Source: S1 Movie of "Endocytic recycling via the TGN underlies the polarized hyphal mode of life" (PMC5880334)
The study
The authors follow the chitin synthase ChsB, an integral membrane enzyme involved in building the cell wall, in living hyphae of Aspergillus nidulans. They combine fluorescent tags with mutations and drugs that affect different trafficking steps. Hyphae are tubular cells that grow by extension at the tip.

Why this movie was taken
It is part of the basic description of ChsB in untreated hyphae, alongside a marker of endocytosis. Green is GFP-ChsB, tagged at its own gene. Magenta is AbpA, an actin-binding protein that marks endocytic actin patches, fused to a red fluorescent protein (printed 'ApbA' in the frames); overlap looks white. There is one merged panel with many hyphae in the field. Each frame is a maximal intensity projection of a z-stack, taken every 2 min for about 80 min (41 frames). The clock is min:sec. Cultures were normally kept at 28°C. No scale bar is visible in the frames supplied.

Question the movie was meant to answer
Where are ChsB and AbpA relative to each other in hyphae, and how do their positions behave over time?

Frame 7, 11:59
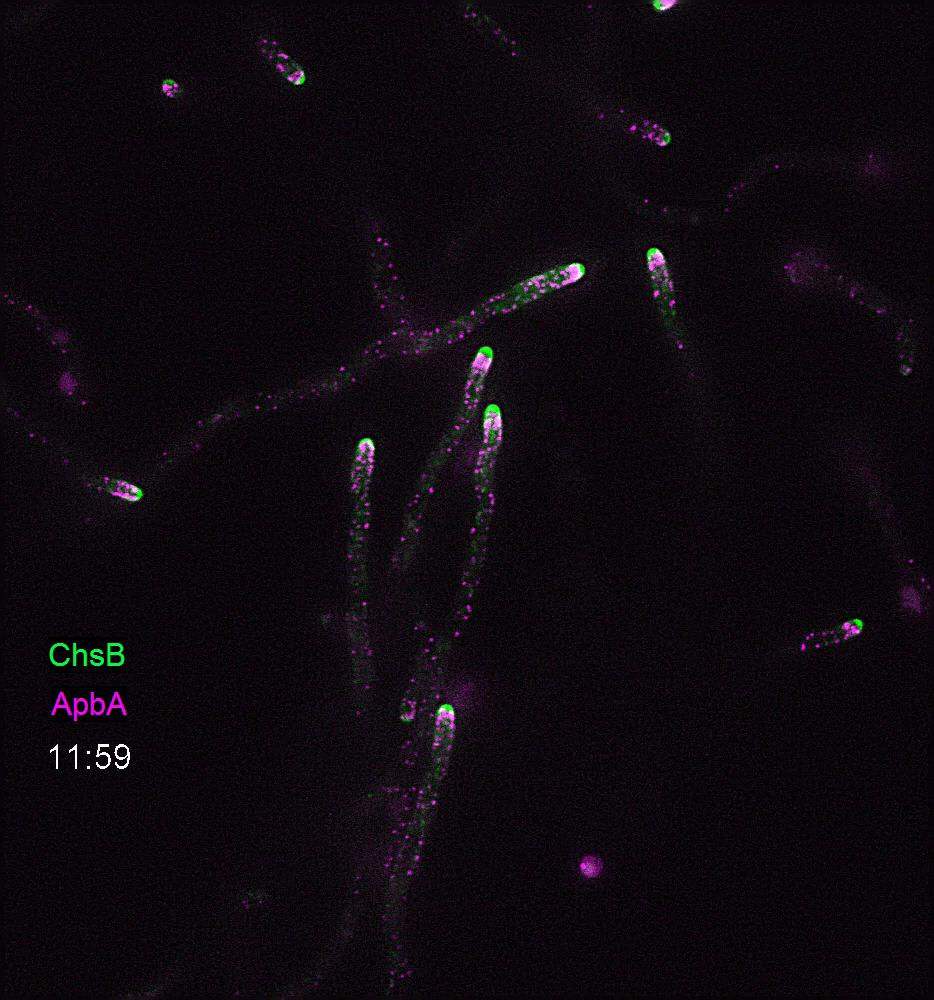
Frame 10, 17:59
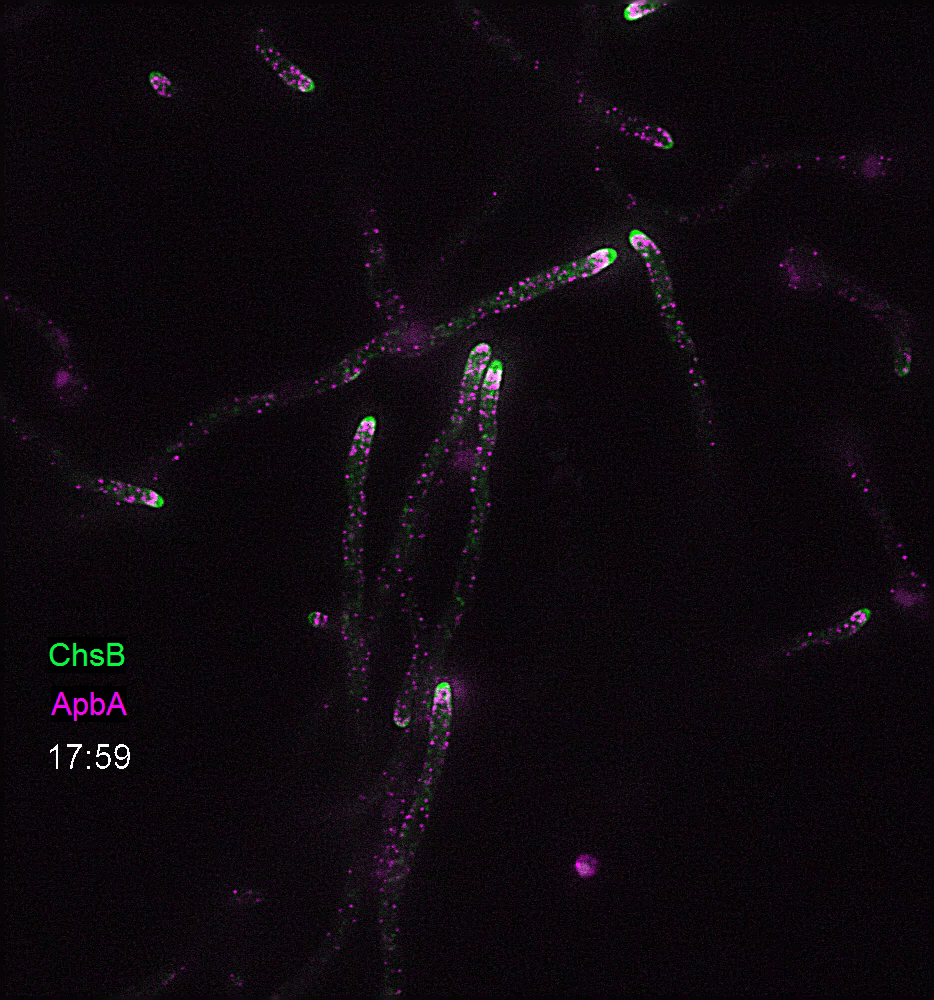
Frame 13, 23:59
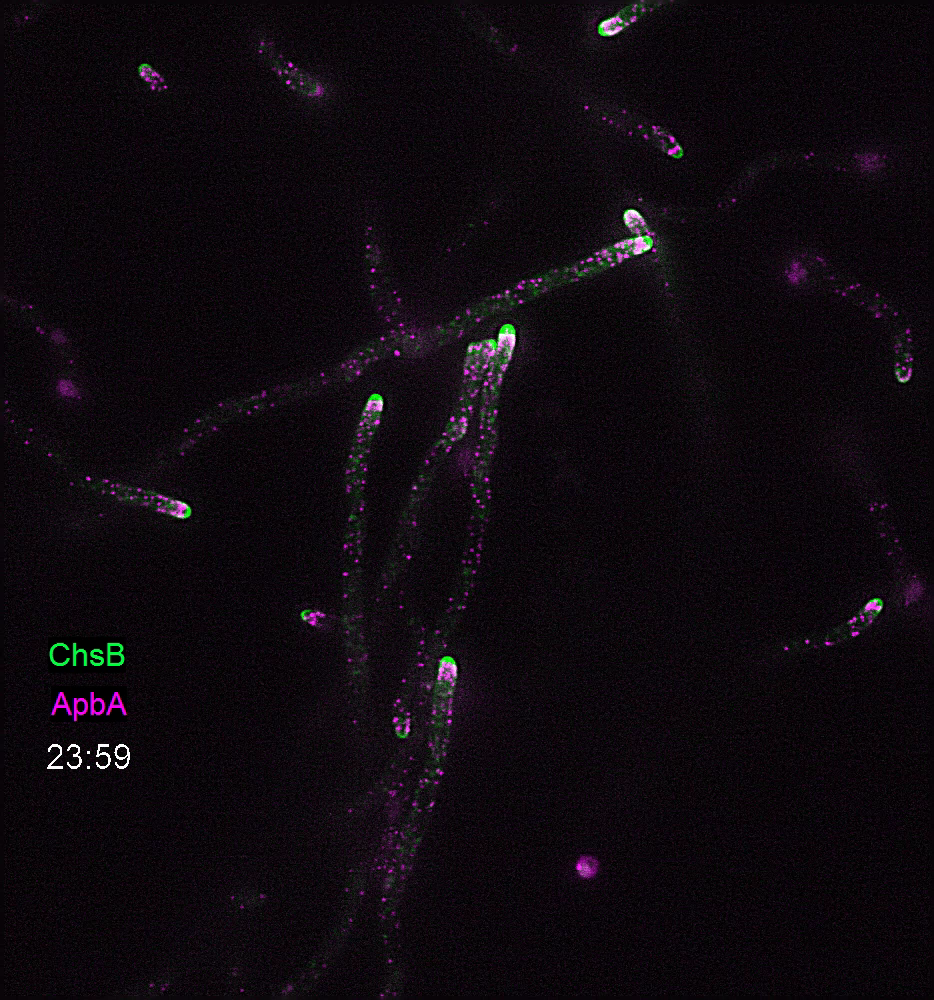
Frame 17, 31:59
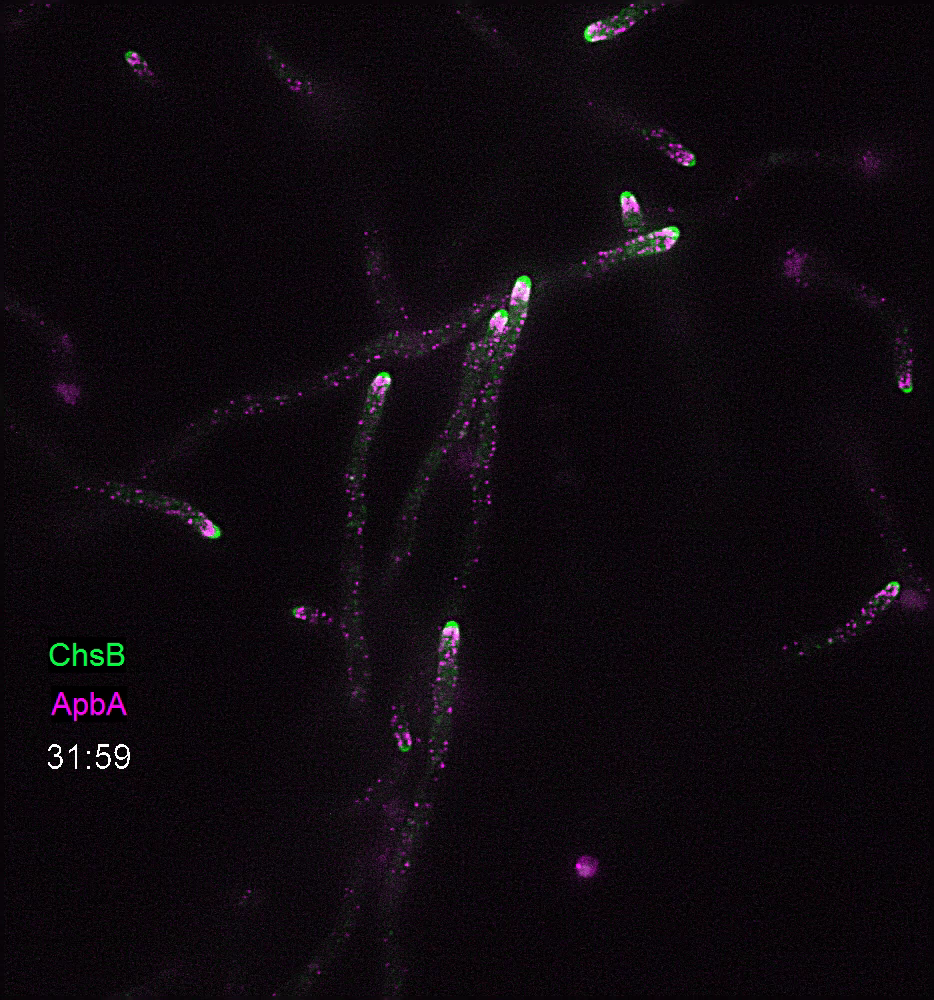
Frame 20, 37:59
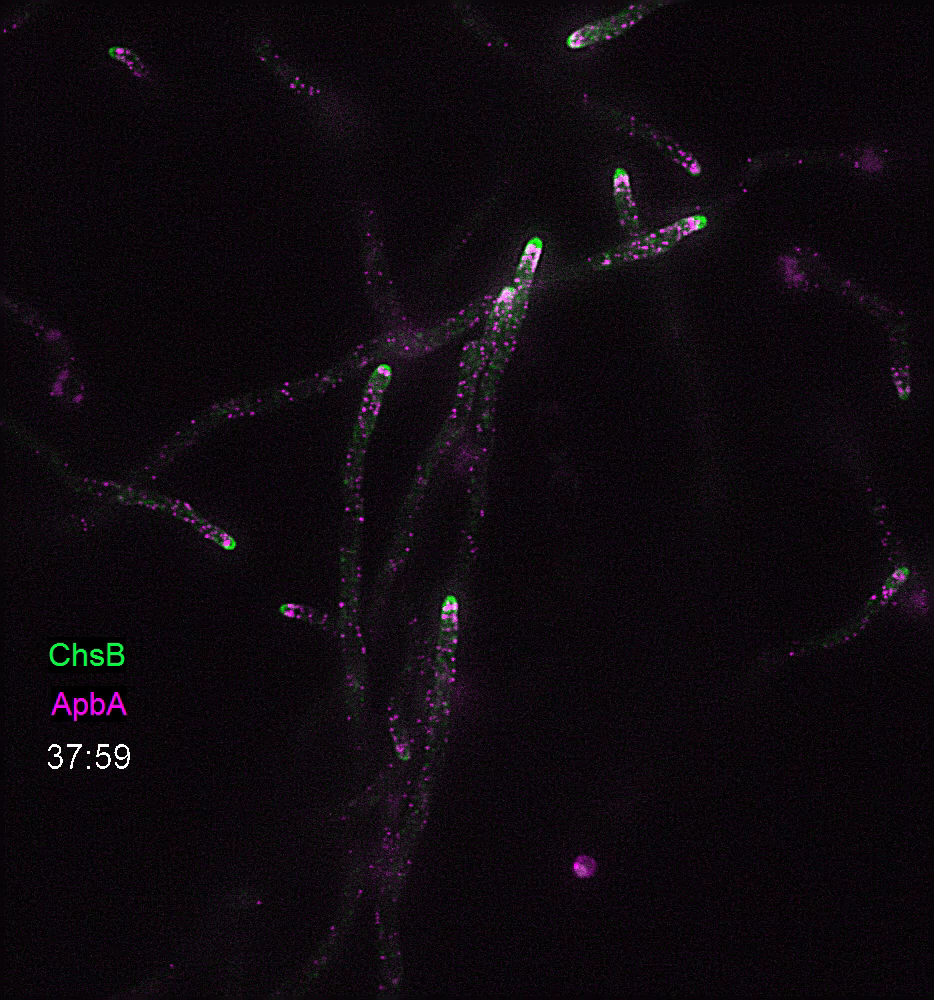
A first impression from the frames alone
A stalled tip loses its ChsB cap, swells to a square end, and restarts off-axis, with ChsB focusing at one corner before a compact AbpA collar appears. Seen: the deep cap thins by 13:59. The apex broadens and squares off by 21:59-23:59 with AbpA patches scattered through it. ChsB gathers at one corner by 23:59-25:59, while a compact collar is clear only by 27:59. Known: tip growth is pulsed and polarity can re-form at a new site. Inference: delivery may choose the new site and endocytic patches may organize around it, so the collar would follow the exocytic site. This is a spontaneous loss and rebuild of the whole ChsB/AbpA order in an untreated cell.

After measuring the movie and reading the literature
Stalled fungal tip dissolves, then restarts sideways
In one untreated fungal filament, growth stopped, endocytic actin patches moved into the very tip, the wall-building enzyme there dimmed, and about ten minutes later both regrouped at one corner and growth resumed from it.

What cannot be decided comes first: this movie does not show why growth stopped, nor that delivery picks the new site before endocytosis organizes around it. Sampling is every 2 min, ChsB is near display saturation, and no other movie has the endocytic marker.

A growing Aspergillus hypha carries a ChsB cap at its tip and a collar of endocytic actin patches behind. The paper uses this movie to show both advancing together (Fig 2A). In 1 of 7 tracked tips this order is fully lost and rebuilt. The tip goes from 9-14 px per 2 min to nearly none between 11:59 and 21:59, broadens, squares off, and grows out again from its right corner. The outline is continuous, so an overlying hypha is unlikely.

ChsB does not thin first. At 13:59 tip ChsB is unchanged (219 to 220) while AbpA rises from 26 to 217; ChsB then falls to 88 by 19:59. A second hypha shows the same AbpA entry and an off-axis restart, but keeps its ChsB. A third slowing hypha shows no clear order, and held AbpA near its apex while still growing. So AbpA entry precedes any ChsB decline in 2 of 3 slowdowns, and entry alone does not stop growth. Across 7 tips, a collar close to the apex is found in 1 of 107 fast and 21 of 28 slow tip-frames, but 22 of the slow frames come from one hypha, and two tips show no such relation on their own.

At restart ChsB first lingers on the left shoulder, then the right corner wins. A bulge further back gathers both proteins and fades. Competition between sites is my inference from one hypha. A compact collar is clear at 27:59, but AbpA rises under the new focus in the same frame as ChsB (possible leakage). Elsewhere the order also fails: the second hypha restarts with AbpA in its tip, the bulge gains both together, and a lateral branch shows AbpA clusters first. At most 1 of 4 sites fits ChsB-first.

The event is not in the passages and figures I read. Nearest is a Neurospora study where patches move into the dome when polarity is transiently lost. In A. nidulans against obstacles, the vesicle domain decays and re-forms off-axis. What remains new is one joint view of ChsB and endocytic patches through a full reset, with two sites that faded: a new case of a known kind.

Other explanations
1) Separate hypha lying over the stalled one: the bud grows continuously out of the squared outline and the neighbour is resolved separately. A z-stack is the needed test and does not exist here. About 0.05.
2) Focus or bending: stacks are projected, and AbpA patches remain sharp while ChsB drops. About 0.03.
3) Bleaching or saturation: the neighbour's cap stays bright in the same frames. About 0.02 for the event; about 0.25 that saturation creates the apparent AbpA lead.
4) Contact or hindrance as trigger: the neighbour's tip was about 57 px behind at f7, so tip contact at onset is unlikely; but restart is at the corner beside the neighbour, and the second stall follows a hyphal crossing. Non-fluorescent obstacles cannot be excluded. About 0.4. 'Spontaneous' is not shown.
5) Imaging stress: other hyphae keep growing; contributor about 0.15.

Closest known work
NEAREST: PMC3365027 (opened, passages), N. crassa: fimbrin collar relocates into the apical dome when polarity is transiently lost, with isotropic expansion and loss of the Spitzenkörper (crn-1 deletion); a movie legend reports coronin patches moving to the tip in normal hyphae. Same: collar collapse at loss of polarity. Differs: species, and no chitin synthase followed or off-axis site choice in passages read.
PMC9882835 (opened, passages), A. nidulans against obstacles: RAB11 vesicle domain spreads, decays and re-forms on a new axis, or as two domains in 21%. Differs: imposed obstacle, and collar not followed through the event in passages read.
PMC12387980 (opened, passages), N. crassa: apical patch cap becomes collar as speed rises; correlation only; no cargo.
PMC8092280 (opened, passages), N. crassa GFP-CHS-1 disperses under confinement and returns in branches; no endocytic marker.
PMC12422587 (A. nidulans mutant recovery over hours) and PMC3697460 (C. albicans model) opened. PMC4371639 seen only in search results.
LEFT AS NEW: ChsB and AbpA seen together through one full reset in wild-type A. nidulans, with transient gathering at two sites that fade.

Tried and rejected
Drift, repeats, fading: none that explain f8-f17. ChsB thinning first: rejected. ChsB before collar at the corner: unresolved, with same-frame AbpA rise. ChsB-first at other sites: not supported at the horizontal hypha, bulge or branch. Lagged speed/ratio correlations: inconsistent between tips. One fast frame has a short gap ('lower' f40) and AbpA nears the apex without stall in 'vert' f2. One slow frame in 'lower' (f2) was not followed up. Horizontal hypha auto-tracking jumped at f11-f13; f13-f20 were marked by hand. First branch and bulge crops were misplaced and discarded. Searches for pulsed growth and polarity-site turnover gave no closer match.

